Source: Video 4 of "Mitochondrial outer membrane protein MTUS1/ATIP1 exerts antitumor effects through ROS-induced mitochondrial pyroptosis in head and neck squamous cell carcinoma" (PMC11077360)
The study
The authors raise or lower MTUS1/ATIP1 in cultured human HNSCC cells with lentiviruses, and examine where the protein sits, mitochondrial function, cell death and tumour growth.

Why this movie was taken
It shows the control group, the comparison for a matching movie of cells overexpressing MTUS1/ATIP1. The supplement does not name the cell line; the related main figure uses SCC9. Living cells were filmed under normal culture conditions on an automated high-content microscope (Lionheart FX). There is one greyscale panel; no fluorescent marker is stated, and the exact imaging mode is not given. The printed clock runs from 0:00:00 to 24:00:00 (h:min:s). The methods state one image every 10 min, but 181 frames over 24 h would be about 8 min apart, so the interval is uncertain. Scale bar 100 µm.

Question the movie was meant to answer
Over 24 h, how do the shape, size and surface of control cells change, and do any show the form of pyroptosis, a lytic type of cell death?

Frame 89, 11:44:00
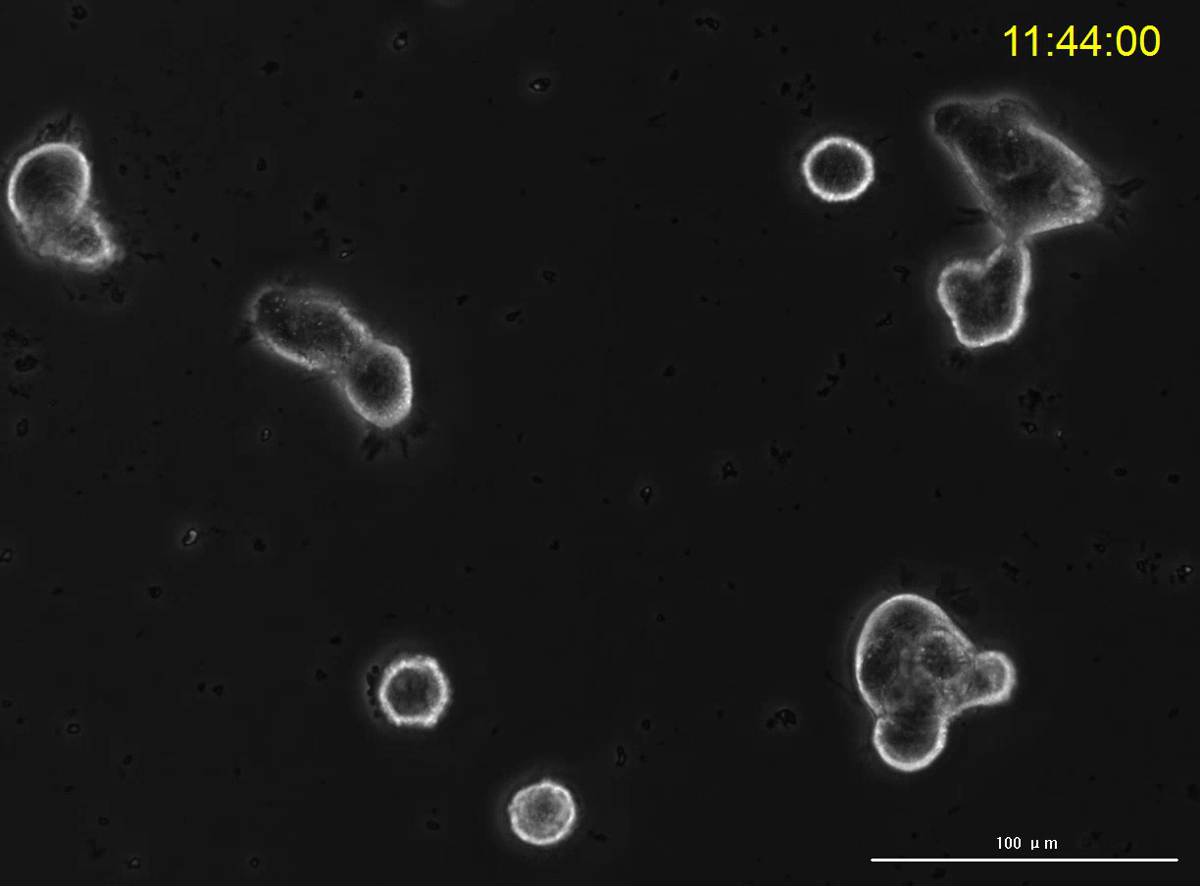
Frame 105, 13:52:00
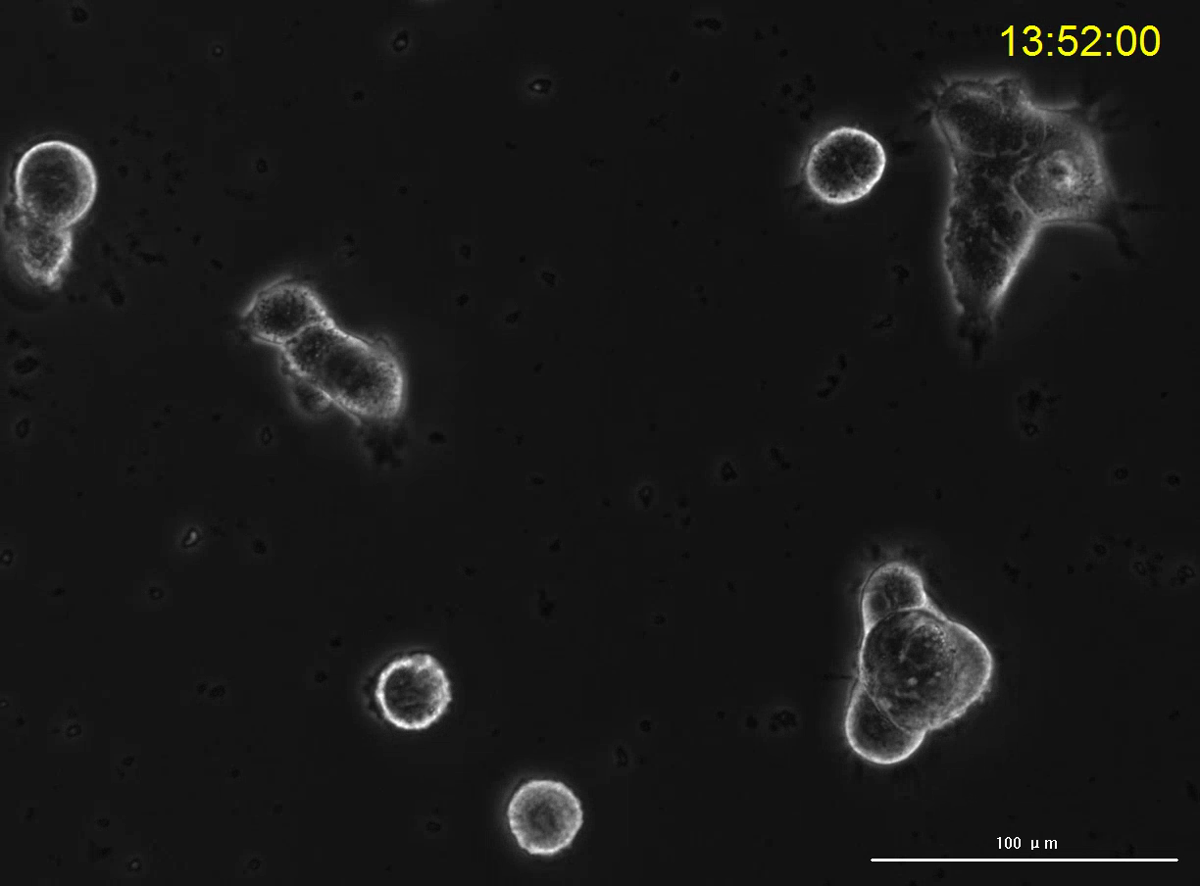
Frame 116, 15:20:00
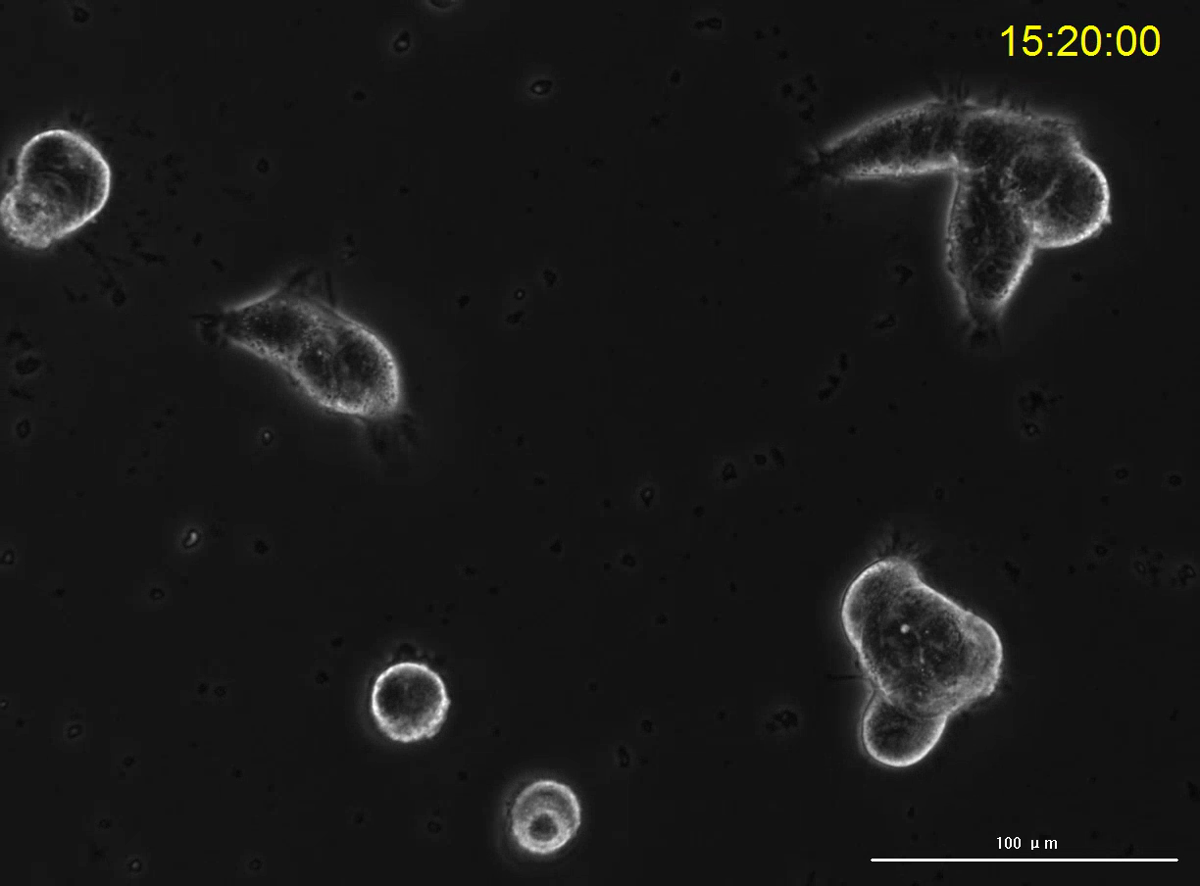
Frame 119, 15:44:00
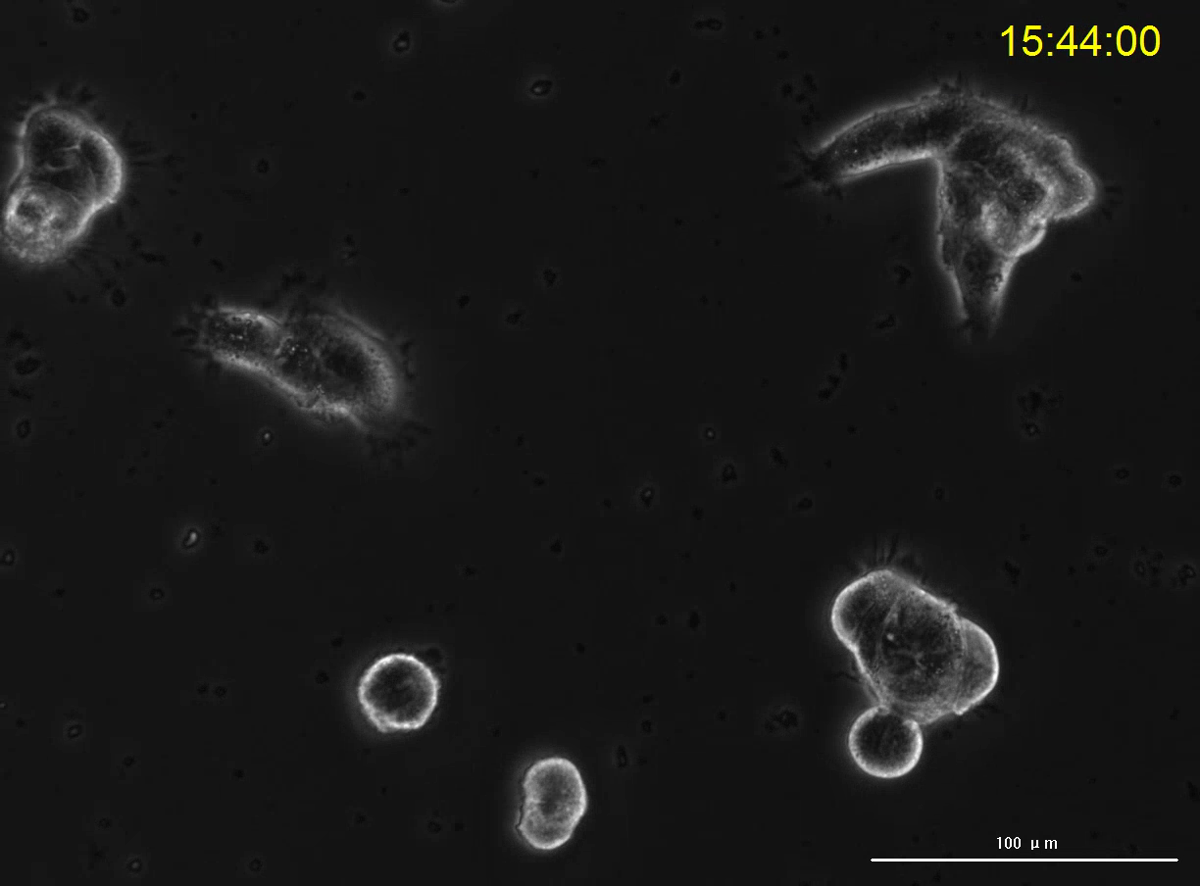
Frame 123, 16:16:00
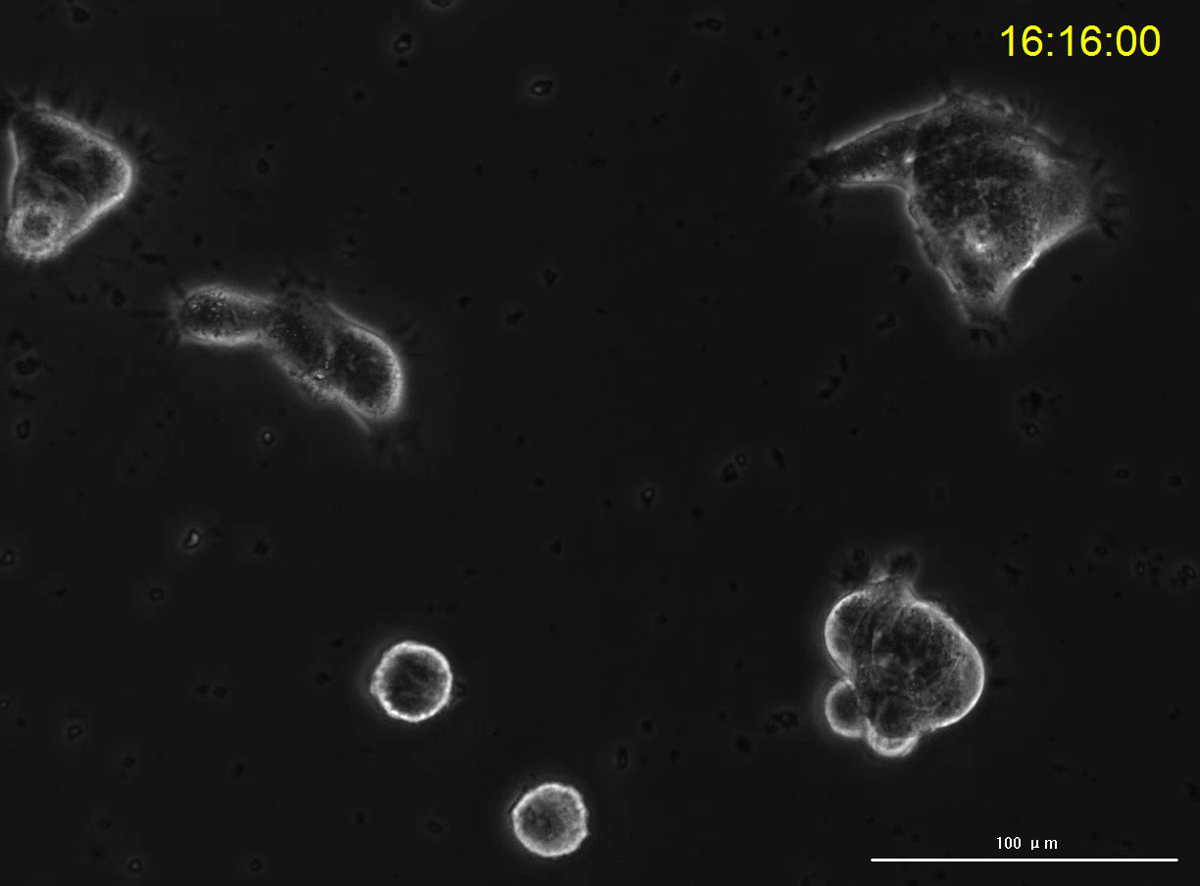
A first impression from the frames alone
Round groups spread within about an hour or two of touching an attached neighbour, while isolated bodies stay round. The three-cell group is compact until it gains a neck to the spindle-shaped group (11:36–11:44), and is part of a flat spiked sheet by 13:36. The neighbouring doublet stays rounded for hours, is oval as it meets the sheet at 14:24, and is a slender anchored arm by 14:40–15:04. Two bodies that touch no one stay round for 24 h. This suggests that a new junction, tension or matrix/secreted signals from the spread group license integrin-based spreading. Group size, time since seeding and patchy substrate are alternatives: both non-spreaders lie in the same part of the field, and the doublet already had spikes and an oval shape around contact. The trio spreads without touching the sheet, so cell number may matter.

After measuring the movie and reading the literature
Round cancer-cell groups flatten around meeting a spread neighbour
In one control movie, two of two small round cell clusters that joined a spread neighbour flattened and two that stayed alone did not, but one of the two had begun to flatten before touching and four larger groups flattened without joining a new neighbour, so the movie cannot show that contact is the cause.

The cause cannot be tested here: there is one field, two contact events on one sheet, no junction or force marker, and no other movie with a spread partner. What follows is about eight bodies.

Both events named by the first reader are real. The small group below the attached sheet is compact until the sheet's spikes reach towards it at frames 84-86; by 87 it is deformed and bridged, and it is flat by about 102-105, roughly two hours later. The upper doublet merges with the sheet at frame 109 and is a stretched, anchored arm by 110-114. Two isolated bodies stay unflattened for 24 h, though both divide, so they are alive. Image quality is steady.

The causal reading does not follow. Two of two contactors flattened, but so did four of six bodies with no new inter-group contact: the sheet enlarged before either merger and the bottom-right group doubled in area and gained spikes touching nobody outside itself; the left trio's members were already adjoining and the top-left group is cut by the frame edge. One of the two contactors, the doublet, began first: spikes from about frame 88-92, then over frames 105-108, still separated, area 689 um2 against 485-531 and a doubled spike signal. I weight the spikes, because the doublet had similar area and rim values earlier when uncompacted.

Several measurements go against my own account. The lower group shows little pre-contact flattening and took about two hours, which suits contact-then-spreading and not a quick pull. IsoA reached four cells and stayed round, against a simple number rule, and gained some late spike signal. Size, contact and place are confounded in the non-spreaders.

Contact between round cells is not sufficient: doublets stay round for hours, as do touching cells in the overexpression movie, which is a poor control. A tempting reverse test fails: the cell that let go and rounded divided about 80 minutes later.

I favour staggered attachment with larger groups ahead and contact as a possible accelerator, at about even odds. Pulling and coalescence are inferred. The paper prints stills of this field in Fig. 3A, and similar mixtures in S3A, but the passages retrieved discuss only cell death. That cells in contact spread more readily is already in print (PMC6369430; for soft gels PMC2711623). The behaviour is visible but ordinary, and partly mis-timed.

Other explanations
1. Contact licensing (a junction or tension permits integrin spreading), about 0.2. FOR: 2 of 2 contactors flattened, and 1 of 2 only after contact; contact-enhanced spreading is stated in print. AGAINST: 1 of 2 began before contact; 4 of 6 flattened with no new contact, so it is not required; contact between round cells is not sufficient (doublets stay round for hours; S3 likewise, with caveats). Exact one-sided p about 0.54 for 2/2 versus 4/6; about 0.17 for the small bodies alone, 2/2 versus 0/2 (my arithmetic on eye counts).
2. Short-range influence before touching (matrix or probing spikes), about 0.15. FOR: doublet spikes rose at gaps of 13-17 um; the sheet's spikes reached the lower group at frames 84-86. AGAINST: the doublet was about 15 um from another body at frame 76 with no spreading.
3. Patchy substrate or intrinsically non-adherent bodies, about 0.1. FOR: both non-spreaders lie together and make few spikes. AGAINST: nothing measured; coating is not visible.
4. Mitotic rounding confused with contact effects, about 0.05. The left cell that detaches and rounds at frames 162-168 divides at about 173-174. It explains that reversal, not the spreading.

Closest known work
Nearest: PMC6369430 (opened by keyword). It states that when cells come into contact with each other, cadherin-type mechanisms engage and they spread 'much more readily and more significantly', and shows a distribution of waiting times before spreading starts. Same: contact-enhanced spreading and staggered onset. Differs: fibroblasts and endothelial cells, single cells. Left as new here: only an untracked-before example in HNSCC clusters, n = 2.
PMC2711623 (opened by keyword): cells on soft gels keep their stiffness-dependent shape unless very close or in molecular contact. Differs: soft gels, fibroblasts and mesenchymal stem cells.
PMC3055898 (abstract only): new cadherin/nectin adhesion suppresses active Rac1 in MDCK cells, which argues against a simple contact-to-spreading signal.
PMC11908352 (epithelial active wetting) and PMC10690954 (pancreatic cancer spheres), openings only: related frame, different cells.

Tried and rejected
Freeze, focus and exposure artefacts: rejected. Failed tracking runs (a check save error, a check no output, a check wrong seed coordinates); results are from a check. Area and rim as proof of pre-contact spreading: weakened, similar values at frames 51-80 and late growth of isoA. Detaching, rounding left cell as a reverse test: rejected, it divides about 80 min after detaching. S3 as a negative control: rejected as unfair (overexpression, many dying cells, no spread partner). Area of the merged sheet: noisy, segmentation splits and merges it. A simple cell-number threshold: not upheld, isoA stays round with four cells for its last hour or so.

